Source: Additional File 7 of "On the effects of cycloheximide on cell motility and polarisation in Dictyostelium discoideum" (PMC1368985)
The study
The authors treat Dictyostelium amoebae with cycloheximide, a protein synthesis inhibitor, and test what it does to uptake, movement and the placing of signalling and cytoskeletal markers within the cell.

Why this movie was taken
It is the control without cycloheximide for the CRAC marker. The caption heading says "without cycloheximide" but its last words say "in the presence of cycloheximide", probably a copying error. Aggregation-competent (starved) Ax2 amoebae expressing CRAC-GFP settled on a chambered coverglass for about 10 min and were challenged with a micropipette holding 1 µM cAMP, a chemoattractant. The micropipette comes in from the right. CRAC-GFP (green) is a PH-domain protein that can bind signalling lipids at the plasma membrane. The DIC image is merged in, seemingly shown here in blue. Single confocal sections, 60x objective, one every 2 s; the clock runs from 0 to 1 min 46 s. When stimulation began relative to the clock is not stated. Scale bar 11 µm.

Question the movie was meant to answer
Where is CRAC-GFP in the cell during exposure to the cAMP micropipette, and does its distribution or the cell's shape and position change over time?

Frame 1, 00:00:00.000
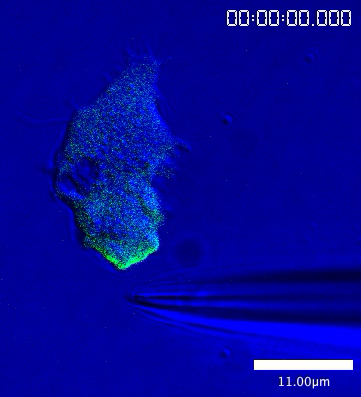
A starved *Dictyostelium* amoeba is reading a cAMP source and is already polarised toward it. From other work, cAMP binds cAR1 receptors spread over the whole surface. Their G protein, partly through Ras, activates PI3-kinase mainly on the side facing the source, while PTEN removes PIP3 from the sides and rear. CRAC binds PIP3 through its PH domain, so CRAC-GFP moves from cytosol to membrane where this lipid builds up, usually where actin pushes out a pseudopod. This untreated control shows how steadily normal cells hold that asymmetry and whether shape and position follow it, a baseline for cells that cannot make new protein.

Here CRAC-GFP lines the membrane as a crescent at the end about 3 µm from the pipette tip, with a weaker patch on the adjacent flank facing the pipette's shaft. The remaining probe is diffuse in the cytosol, leaving out a rounded compartment, probably a vacuole or the nucleus. The cell is about 24 µm long, and fine projections at the far end and sides are probably retraction fibres or filopodia. Signalling therefore began before the clock did, so the initial recruitment is not captured. A front that happened to face this way beforehand cannot be excluded from one frame.

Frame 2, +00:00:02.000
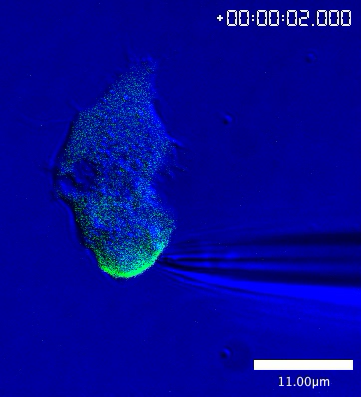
The amoeba is pushing out the front where PIP3 signalling is active. In 2 s the pointed tip rounds into a smooth, broad pseudopod, advancing about 1 µm, while the flank beside it bulges out by a similar amount and the far end barely moves. Local protrusion therefore leads, with little sign yet of the whole body following. CRAC-GFP stays at the membrane through this change and forms a more continuous, slightly longer crescent, so PIP3 is probably being made as the membrane advances, with actin assembly beneath it driving the push. The rounded edge could also include a pressure-driven bulge, which this marker cannot distinguish.

The experimenter has meanwhile moved the pipette about 5 µm, almost against the flank edge of the crescent. From other work, cAMP diffuses across such distances well within a second, whereas CRAC recruitment takes several. The crescent now reaches toward the tip but remains strongest at the original end, so reorientation is not yet established, and contact with the pipette could affect shape.

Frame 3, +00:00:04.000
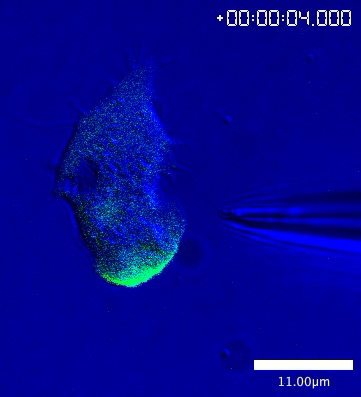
The amoeba keeps its existing PIP3 front although the cAMP source has just moved. The experimenter pulled the pipette back about 8 to 9 µm, so its tip now sits about 4 µm from the flank, facing a stretch with little CRAC-GFP. The crescent stays strongest at the original end and still runs part-way up the flank, so PI3-kinase activity there probably has not yet readjusted. Two seconds is too short to separate response lag from a front that sustains itself.

That front advances another 1 µm or so, and the flank swells outward by a similar amount toward the new tip position. Because the swelling is largely outside the crescent, protrusion there does not need strong PIP3 enrichment; it could be actin-driven, pressure-driven, or relief after the pipette's withdrawal. The far end has drawn in slightly, leaving fine fibres, so the rear may be starting to follow, probably through myosin II contraction.

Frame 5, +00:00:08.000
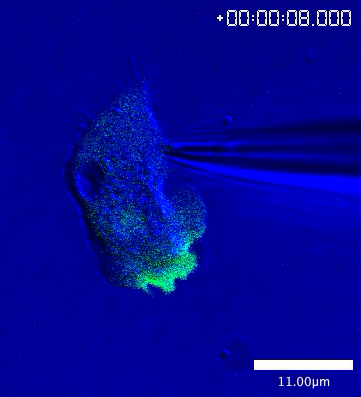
The amoeba is breaking its smooth front into a ruffled one and shifting it toward the side the pipette is on. The CRAC-GFP edge is slightly ragged by 6 s and deeply notched by 8 s; the signal fades from the far-side corner and lines a concave notch beside the flank bulge. PIP3 is therefore moving laterally within the existing front, probably as PI3-kinase wanes on one side and persists on the other. The notches could be ruffles or forming macropinocytic cups, which are PIP3-rich in other work, or folds cut by the single section.

The flank bulge has grown about 2 µm with only weak CRAC-GFP, again showing protrusion without strong enrichment. The far end and far-side flank draw in by 1 to 2 µm, leaving fibres, so the rear is now clearly following.

The experimenter drove the tip to the flank's rearward half between 6 and 8 s. No CRAC-GFP has gathered there yet, although there has been little time for it.

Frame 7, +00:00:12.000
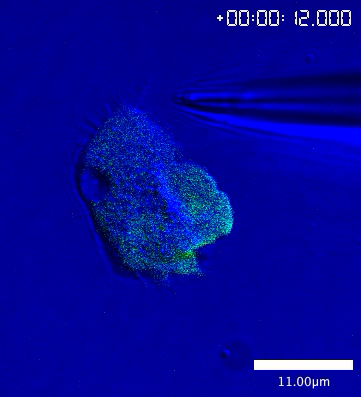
The amoeba is swapping fronts: it gives up the old PIP3-rich end and makes the flank bulge its leading pseudopod. CRAC-GFP has already faded along the old front by 10 s, and by 12 s only a weak remnant lies in the notch while that end draws back about 1.5 µm. PI3-kinase activity there has probably dropped and phosphatases are clearing the PIP3, though ruffles leaving the single section could add to the loss.

The bulge extends steadily, about 3 µm in 4 s. CRAC-GFP spreads along it from the notch side and lines its outer edge, at two to three times the cytosolic level, only by 12 s. Protrusion thus preceded strong enrichment, although this flank carried a faint patch at 0 s that vanished as it bulged; PIP3 may reinforce this pseudopod rather than start it.

The experimenter has moved the tip toward the rear, leaving it about 4 µm from that end and 15 µm from the new band. Even so, the rear recruits no visible CRAC-GFP and retracts about 3 µm, mostly after 10 s. The new front probably reflects earlier tip positions beside this flank, with the rear still refractory, but spontaneous pseudopod splitting is possible.

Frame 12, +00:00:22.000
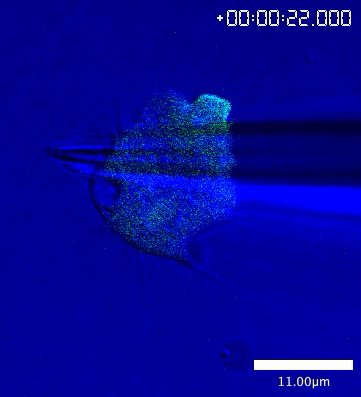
The amoeba completes its front swap and turns the new pseudopod toward where the pipette had been parked. By 14 s CRAC-GFP forms a clear crescent along the bulge; by 18 s it has left the outward point and gathered at the corner facing the tip. The tip stayed nearly still from 12 to 16 s, so this shift probably reflects gradient-biased PI3-kinase activity after a lag of several seconds. The pseudopod meanwhile advances steadily, about 8 µm in 10 s. PIP3 now accompanies protrusion, probably by sustaining actin assembly.

The original front loses its visible CRAC-GFP patch and retracts about 2 µm, drawing out a fibre. This end now behaves as the rear, so polarity has almost reversed by lateral turning.

After 18 s the experimenter sweeps the pipette across the cell, leaving the tip beyond its far flank. The CRAC-rich lobe persists and that flank recruits none yet, suggesting short-term persistence. The shaft darkens the transmitted image but not the CRAC-GFP signal, so the missing rim beneath it is real.

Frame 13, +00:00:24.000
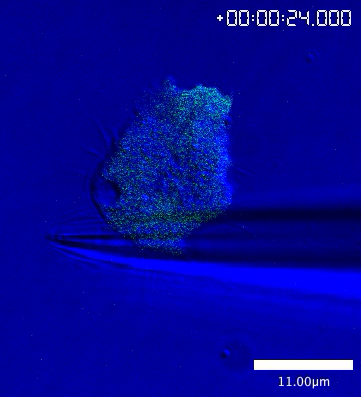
The amoeba keeps the same leading end even though the cAMP source is now on the opposite side of the cell. In these 2 s the PIP3-rich lobe advances about 1 µm and broadens. The notch beside it fills, and CRAC-GFP changes from a sharp rim to a weaker, ragged patch across the front. PI3-kinase activity may be less tightly focused without a gradient pointing at that corner, though ruffling or membrane tilted through the section would look similar.

The experimenter has swept the tip another 9 to 10 µm rearward, leaving it about 6 µm off the far flank. Neither the flank that the shaft has just crossed nor the far flank nearest the tip shows a CRAC-GFP rim, so PIP3 remains confined to the old lobe. The far flank has had at most a few seconds of exposure, so lag and front dominance both remain possible. The rear shows little further retraction.

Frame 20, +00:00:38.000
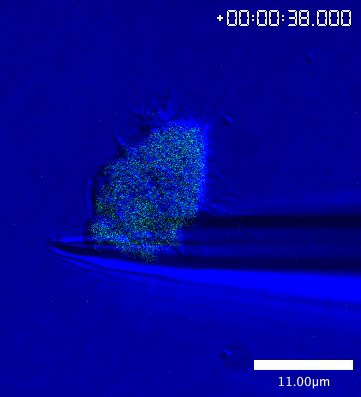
The amoeba abandons its second front and, after several seconds without an obvious one, starts to reorient toward the relocated cAMP source. CRAC-GFP fades from the lobe by 28 s, when a margin 1 to 2 µm wide remains in outline with little probe of any kind, so the lobe first thins or lifts out of the section. That end then draws back, about 4 µm in all, leaving fibres, while the adjacent flank retracts about 3 µm. PI3-kinase activity there has probably dropped and actomyosin contraction taken over. The earlier persistence was therefore brief, which weakens lasting front dominance as an explanation.

From 32 to 36 s CRAC-GFP is diffuse, with no clear crescent. At 38 s a lobe of about 2 µm appears at the corner nearest the almost stationary tip, no brighter than the cytosol behind it. This suggests gradient-guided protrusion some 14 s after the tip arrived, before any detectable PIP3 recruitment.

A rounded, CRAC-free compartment at the tip-facing flank shrinks from about 3 to 2 µm by 28 s and is gone by 30 s, probably a contractile vacuole discharging, though it could have left the section. In other work these vacuoles sit at the rear of polarised cells (PMC9344532), and this flank faced away from the second front.

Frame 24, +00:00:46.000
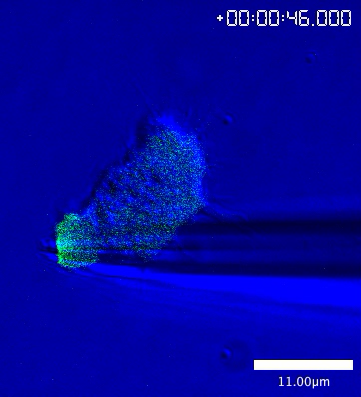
The amoeba commits to a third front, this time aimed at the relocated cAMP source. The lobe first seen at 38 s advances about 4 µm by 44 s, while CRAC-GFP is still no brighter than the cytosol at 40 s, about 1.5 times brighter throughout the lobe at 42 s, and a sharp crescent at 44 s. Protrusion again leads, with PI3-kinase activity probably reinforcing it once the lobe nears the tip and the local cAMP gradient steepens.

From 44 to 46 s the forward advance stalls close to the tip, yet the signal strengthens and the pseudopod spreads sideways to about 6 µm. Receptors at its leading edge may no longer sense a source ahead, or the pipette may block it.

The opposite end narrows and draws in by 1 to 2 µm, leaving fibres and no CRAC-GFP rim, so it is becoming the rear. A strong crescent formed about 20 s after the tip arrived, showing that polarity is re-established rather than simply held.

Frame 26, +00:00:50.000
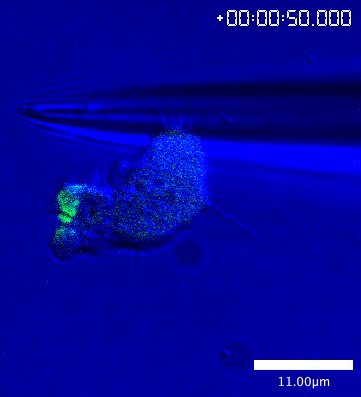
The amoeba splits its third front into two lobes, and the experimenter then sweeps the cAMP source about 15 µm back across the cell. By 48 s, with the tip almost unmoved, the pseudopod has widened to about 7 µm and CRAC-GFP lines a thin, sharp rim, strongest at its two corners with a shallow dent between them beside the tip. PI3-kinase activity was therefore probably already shifting sideways along the blocked front.

At 50 s the corner nearer the relocated tip, still about 10 µm from it, carries a dense CRAC-GFP patch; the other, now a rounded lobe, keeps only weak signal. Unequal PIP3 could mark one lobe winning, but 2 s or less is short for a gradient response. The front also jumps about 3 µm in the sweep direction, its neck blurs and a flank fibre now runs straight, so the passing pipette probably dragged or folded it, concentrating membrane and probe.

The rear draws in about 1.5 µm further and recruits no clear CRAC-GFP.

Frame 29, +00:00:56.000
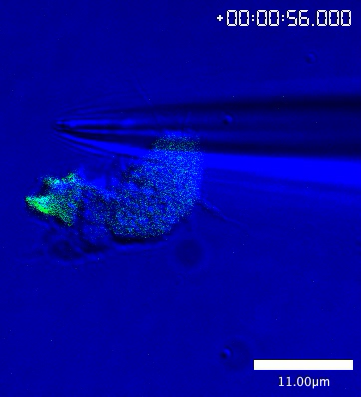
The amoeba settles the competition between its two lobes: the CRAC-rich one becomes the pseudopod and the other is given up. The losing lobe is nearly free of CRAC-GFP by 52 s, and by 56 s it is a flattened, spreading outline that lacks even cytosolic probe. It has lost any PIP3-rich rim in view, but much of it probably lies outside the section, so retraction is not shown. The winning lobe advances about 3 µm in 6 s, too sustained for simple dragging, though the passing pipette could still have biased which lobe won.

CRAC-GFP fills this lobe more than it outlines it, as expected if thin, ruffled membrane lies in the section. The experimenter moves the tip about 4 µm until 54 s, then holds it. The lobe keeps extending outward, roughly along its existing axis, but by 56 s a second, ragged CRAC-GFP edge faces the tip about 6 µm away, across a notch. PIP3 may be starting to turn toward the source. The rear hardly moves and carries no CRAC-GFP rim.

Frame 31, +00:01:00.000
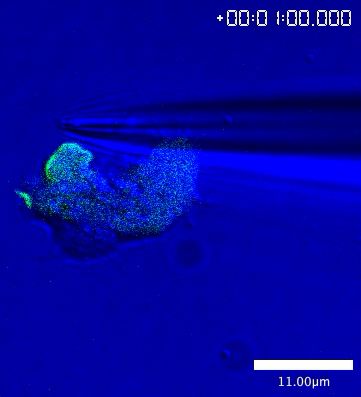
The amoeba turns its leading edge toward the nearly stationary cAMP tip by growing a new pseudopod from the side of the winning lobe. The ragged CRAC-GFP edge seen at 56 s becomes a rounded bud by 58 s and a lobe about 5 µm wide by 60 s, having advanced about 3 to 4 µm to within 2 to 3 µm of the tip. Here recruitment does not trail: the edge was already CRAC-positive before it budded, and its patchy signal joins into a continuous rim by 60 s. This pseudopod may therefore grow from PIP3 inherited from the lobe. Its direction fits gradient-biased PI3-kinase activity some 10 s after the sweep, though the rim is strongest on the outward side rather than directly at the tip.

The former outward front loses most of its CRAC-GFP, keeping a compact spot, then a thin arc that appears detached. PIP3 probably persists there on membrane joined outside the section.

The abandoned lobe's region shows a broad, granular outline still without cytosolic probe, so much of it probably remains outside the section. The rear draws in by only about 0.5 µm.

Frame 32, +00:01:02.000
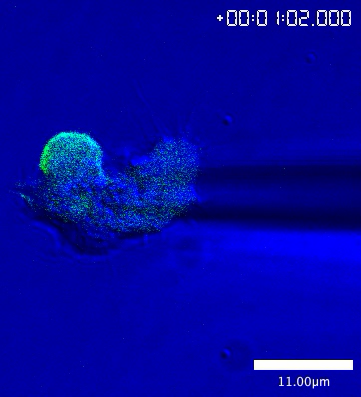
The amoeba keeps enlarging its newest pseudopod even as the cAMP source is moved away. In 2 s the lobe advances just over 1 µm and swells from about 5 to nearly 7 µm wide, becoming a smooth dome. CRAC-GFP now lines most of its edge, still strongest on the outward side, so PIP3 is spreading with the growing membrane. Spread around the dome suggests PI3-kinase is active across the whole pseudopod rather than tightly aimed.

The experimenter has swept the pipette toward the rear half of the cell. Its shaft is blurred and its tip no longer resolved, so the present gradient direction is unknown, and this growth probably reflects the earlier exposure. The rear flank bears fine fibres and still no CRAC-GFP rim, so the front-rear asymmetry holds.

The detached arc has almost faded, probably through PIP3 removal or leaving the section. The abandoned lobe's outline draws in by about 1 µm, so some retraction there is likely.

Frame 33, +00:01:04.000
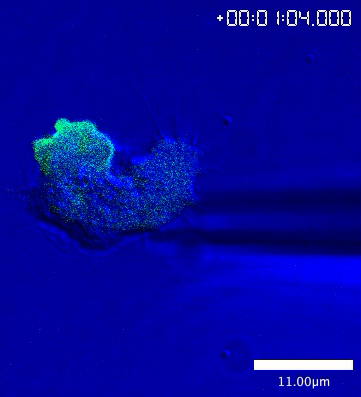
The amoeba keeps driving out its newest pseudopod but breaks the smooth dome into several small bulges. The lobe advances about 1.5 µm and widens from about 7 to nearly 9 µm in 2 s, so protrusion has not slowed although the cAMP source has left. CRAC-GFP fills two knobs either side of a notch on the outward part and leaves only a thin, weak rim on the flank facing the rear. PI3-kinase activity is therefore probably splitting into local patches, each backed by its own actin burst, although ruffled membrane tilted through the section would also look brighter. A similar ragged edge came shortly before the first front lost its CRAC-GFP, but one frame cannot show whether this one will follow.

The experimenter has shifted the shaft another 3 µm or so toward the flank opposite the pseudopod; its tip is still unresolved. The rear recruits no CRAC-GFP rim and barely moves. The detached arc is gone.

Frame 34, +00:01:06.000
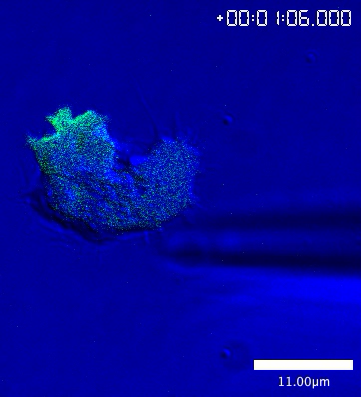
The amoeba turns its ruffled pseudopod into separate small projections, advancing only at certain points while no front forms toward the relocated cAMP source. Two neighbouring knobs push out by a little over 1 µm and a third corner sharpens into a spike, but the notches between them stay almost where they were, so they deepen because the membrane around them moves. CRAC-GFP is strongest in the knobs and along the notch edges, while the thin rim on the side facing the rear has faded. PI3-kinase activity and actin assembly are therefore probably restricted to patches. The concave edges could be forming macropinocytic cups, but no closure is visible.

The pipette has moved about 2 µm farther, and its blurred end now seems to lie some 3 µm off the flank opposite the pseudopod. That flank shows no CRAC-GFP rim, consistent with the earlier lag. The abandoned lobe's outline draws in by about 1 µm, supporting continued retraction, and the rear barely moves.

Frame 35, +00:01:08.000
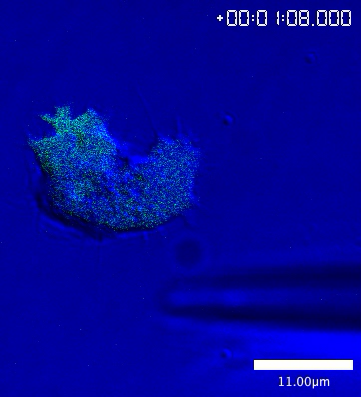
The amoeba is stalling its ruffled front as PIP3 there begins to fall. The two knobs stop advancing, apart from a side spike that lengthens by roughly 0.5 µm, and CRAC-GFP loses its bright edges along the notches, leaving a weaker, more diffuse haze in the knobs. PI3-kinase activity is probably declining and phosphatases are clearing the lipid, so actin-driven protrusion loses its support. This follows the sequence seen at the first front, where a ragged edge came before CRAC-GFP loss. Ruffles leaving the section could contribute to the dimming. The notches stay open, so there is still no evidence of macropinocytic closure.

The experimenter has withdrawn the pipette about 6 µm farther from the opposite flank, probably weakening the cAMP stimulus there. That flank still shows no CRAC-GFP crescent, so no replacement front has formed. The abandoned lobe's outline draws in by about 1 µm more, while the rear barely moves.

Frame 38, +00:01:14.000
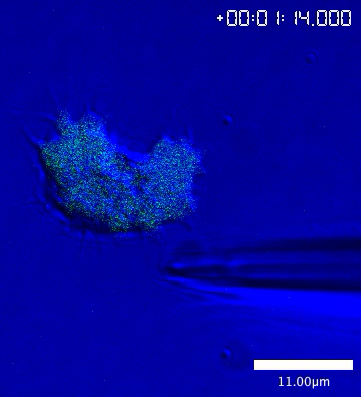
The amoeba gives up its ruffled front and spends this interval without a clear PIP3 pole. CRAC-GFP in the knobs dims further by 70 s and has nearly levelled with the cytosol by 74 s, while the probe elsewhere brightens by about a third or more and the total in the section hardly changes, consistent with release from membrane as the lipid is cleared. The side spike collapses to a thin fibre, and the neighbouring corner pulls back by about 1.5 µm, leaving radiating retraction fibres. With PI3-kinase and actin support fading, cortical contraction is probably winning. The notches become shallower without any vesicle visibly pinching off, so they now look more like collapsing ruffles than macropinocytic cups.

The experimenter brings the tip into focus by 70 s, then moves it closer, mostly after 72 s, to about 4 µm from the opposite flank. That edge turns from smooth to slightly uneven, with two small bumps by 74 s but no CRAC-GFP crescent. They could be the first protrusions toward the source, but are too small to call a new front. The rear barely moves.

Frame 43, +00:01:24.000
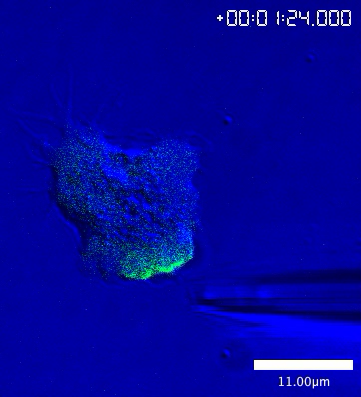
The amoeba builds a fourth front directly toward the cAMP tip, confirming that the small bumps at 74 s began a pseudopod. A bud appears at 76 s and the edge advances about 5 µm by 84 s, fastest before 80 s and slower as it reaches the stationary tip. CRAC-GFP lags: it is barely enriched at 78 s, clear at 80 s and a strong crescent by 82 s, so PIP3 again probably reinforces protrusion. The front is about 12 µm wide, but CRAC-GFP gathers only in its tip-facing part, as expected if the local gradient focuses PI3-kinase.

This crescent forms some 6 to 8 s after the close approach, against about 20 s for the third front. Absence of a competing front may have helped, as may earlier exposure. Cytosolic probe falls to roughly a third in the cell body. Recruitment can explain only part of this, because the total in the section also drops by a quarter; a flatter cell or a shift of the section probably adds to it. The former ruffled end draws in 1.5 to 2 µm, leaving fibres, while the old rear barely moves.

By 84 s the tip has moved about 5 µm; the crescent sharpens and persists, too soon to judge reorientation.

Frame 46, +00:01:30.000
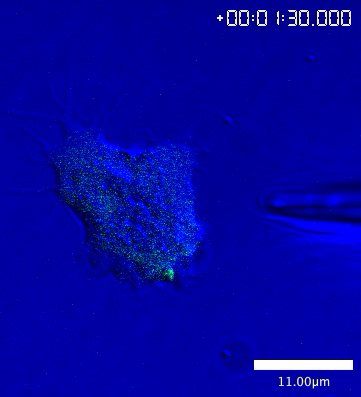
The amoeba dismantles its fourth front within about 6 s of losing the nearby cAMP source. The experimenter moves the tip about 13 µm by 86 s, then holds it roughly 7 µm off the adjacent flank. CRAC-GFP still forms a strong crescent at 86 s, becomes a shorter, ragged patch at 88 s, and is one small spot by 90 s. PI3-kinase activity there has probably dropped while phosphatases such as PTEN clear the PIP3, so a front that took seconds to form does not sustain itself. The edge creeps forward by just under 1 µm until 88 s, then stops and draws back slightly. The far-side part of this front also loses cytosolic probe, leaving only a faint outline, so it has thinned, retracted or left the section.

The flank nearest the new tip bulges by about 1 µm without a CRAC-GFP rim. Given the earlier fronts, this may be protrusion starting ahead of PIP3, but it is too small to call a fifth front. The former ruffled end draws in by under 1 µm.

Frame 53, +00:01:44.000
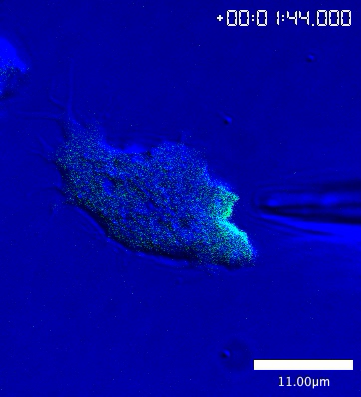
The amoeba builds a fifth front toward the nearly stationary cAMP tip, so the slight bulge at 90 s was indeed its beginning. The last CRAC-GFP spot of the fourth front is almost gone by 92 s, while a small, barely enriched projection pushes from the neighbouring flank. Visible recruitment there starts around 96 s, some 10 s after the tip arrived, again trailing protrusion.

By 100 s there are two buds, which round into lobes with CRAC-GFP rims by 102 s. Unlike the earlier split, neither loses: by 104 s the cleft has opened out and a nearly continuous band faces the tip, about 2 µm away, after an advance of 5 to 6 µm. PI3-kinase patches have probably merged under a shared gradient; no cup closes.

The abandoned front draws in by 2 to 3 µm to a smooth flank, so actual retraction explains much of its loss. The opposite end becomes a fibre-trailing rear without CRAC-GFP. A second cell has advanced into view behind it, perhaps sensing the same cAMP or following this cell.

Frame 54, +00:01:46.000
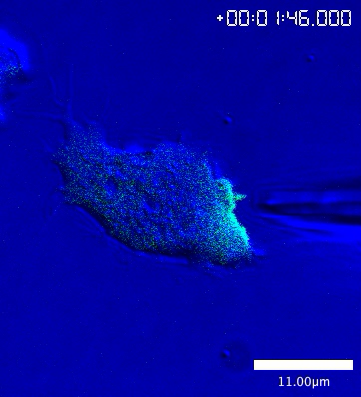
The amoeba consolidates its fifth front into one broad, PIP3-rich edge facing the nearly stationary cAMP tip. The shallow cleft left between the two lobes fills by about 1 µm while the outer lobe corner stops or draws back slightly. CRAC-GFP brightens into an almost continuous rim, supporting the idea that the PI3-kinase patches have merged. A thin CRAC-positive spike reaches about 0.7 µm farther than the earlier corner, to about 1.5 µm from the tip. It is probably an actin-rich filopodium, or a ruffle seen edge-on.

The rear barely moves, keeps its fibres and recruits no CRAC-GFP rim. The second cell changes its outline at the edge of view, but its direction cannot be judged.

Across the movie, this untreated cell repeatedly rebuilds polarity within seconds to about 20 s after the source moves. Protrusion usually, though not always, precedes strong PIP3 enrichment, and abandoned fronts lose it. The cell therefore turns by making new fronts, with a net displacement of only about 5 µm.

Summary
A starved *Dictyostelium* amoeba senses cAMP through surface receptors. From other work, PI3-kinase makes PIP3 on the side facing the source and PTEN removes it elsewhere, so CRAC-GFP marks active front membrane. Actin probably pushes that front out while myosin contracts the rear. The cell began polarised, with a crescent near the pipette tip (0 s). As the experimenter moved the tip, the cell replaced its front repeatedly. It gave up the first (8–12 s) for a flank bulge that turned toward the tip (12–18 s), which then collapsed (24–32 s). A third front formed across the cell (38–46 s), then split. One lobe won, budded toward the tip (56–60 s), ruffled and lost PIP3 (64–74 s). A fourth front formed (74–84 s) and faded within about 6 s of the tip leaving. A fifth merged from two lobes (90–106 s). Most abandoned ends retracted, leaving fibres.

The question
The movie answers this clearly for this one cell, partly for chemotaxis in general. CRAC-GFP sits diffusely in the cytosol and concentrates on the membrane of the active pseudopod, usually toward a current or recent tip position (0, 44, 82 and 106 s). It is not fixed: it leaves abandoned fronts and nearly disappears from the membrane between some fronts (32–36 and 74 s), when the cytosol is brightest, as expected if the probe exchanges between the two, although changes in cell thickness or section also alter brightness. Shape changes throughout, from elongated to rounded to curved. The cell turns mainly by making new fronts, with a net shift of roughly 5 µm. Initial recruitment was missed, the single section hides some membrane, and pipette contact may have distorted shape near 50 s. Cycloheximide's effect cannot be judged here.

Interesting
First, protrusion often precedes strong CRAC-GFP enrichment (bulge at 2–12 s, lobes at 38–44, 76–82 and 90–96 s); the third lobe was no brighter than cytosol for its first 2 s or more. The bud at 56–60 s is an exception, growing from an edge that already carried CRAC-GFP. PIP3 may reinforce pseudopods rather than start them, which fits work showing that PIP3 signalling is nonessential for gradient sensing (PMC3969243). I am moderately sure; thin new lobes fill little of the section, so weak early recruitment could be missed. Imaging CRAC-GFP with an actin reporter by fast TIRF, and repeating in PI3-kinase mutants, would test it.

Second, reorientation time varied: a strong crescent took about 20 s for the third front but 6–8 s for the fourth, which had no competing front. An existing front may suppress new ones. I am unsure, since distance and prior exposure differed. Switching defined microfluidic gradients in cells with and without a front would separate these.

Third, front edges turned ragged before losing PIP3 (6–12, 24–28, 64–74 and 88–90 s). Fragmenting actin or PI3-kinase patches could mark failing fronts. I am fairly sure of the sequence, not the cause. Volumetric imaging with PTEN and actin markers would exclude section effects and show which changes first.

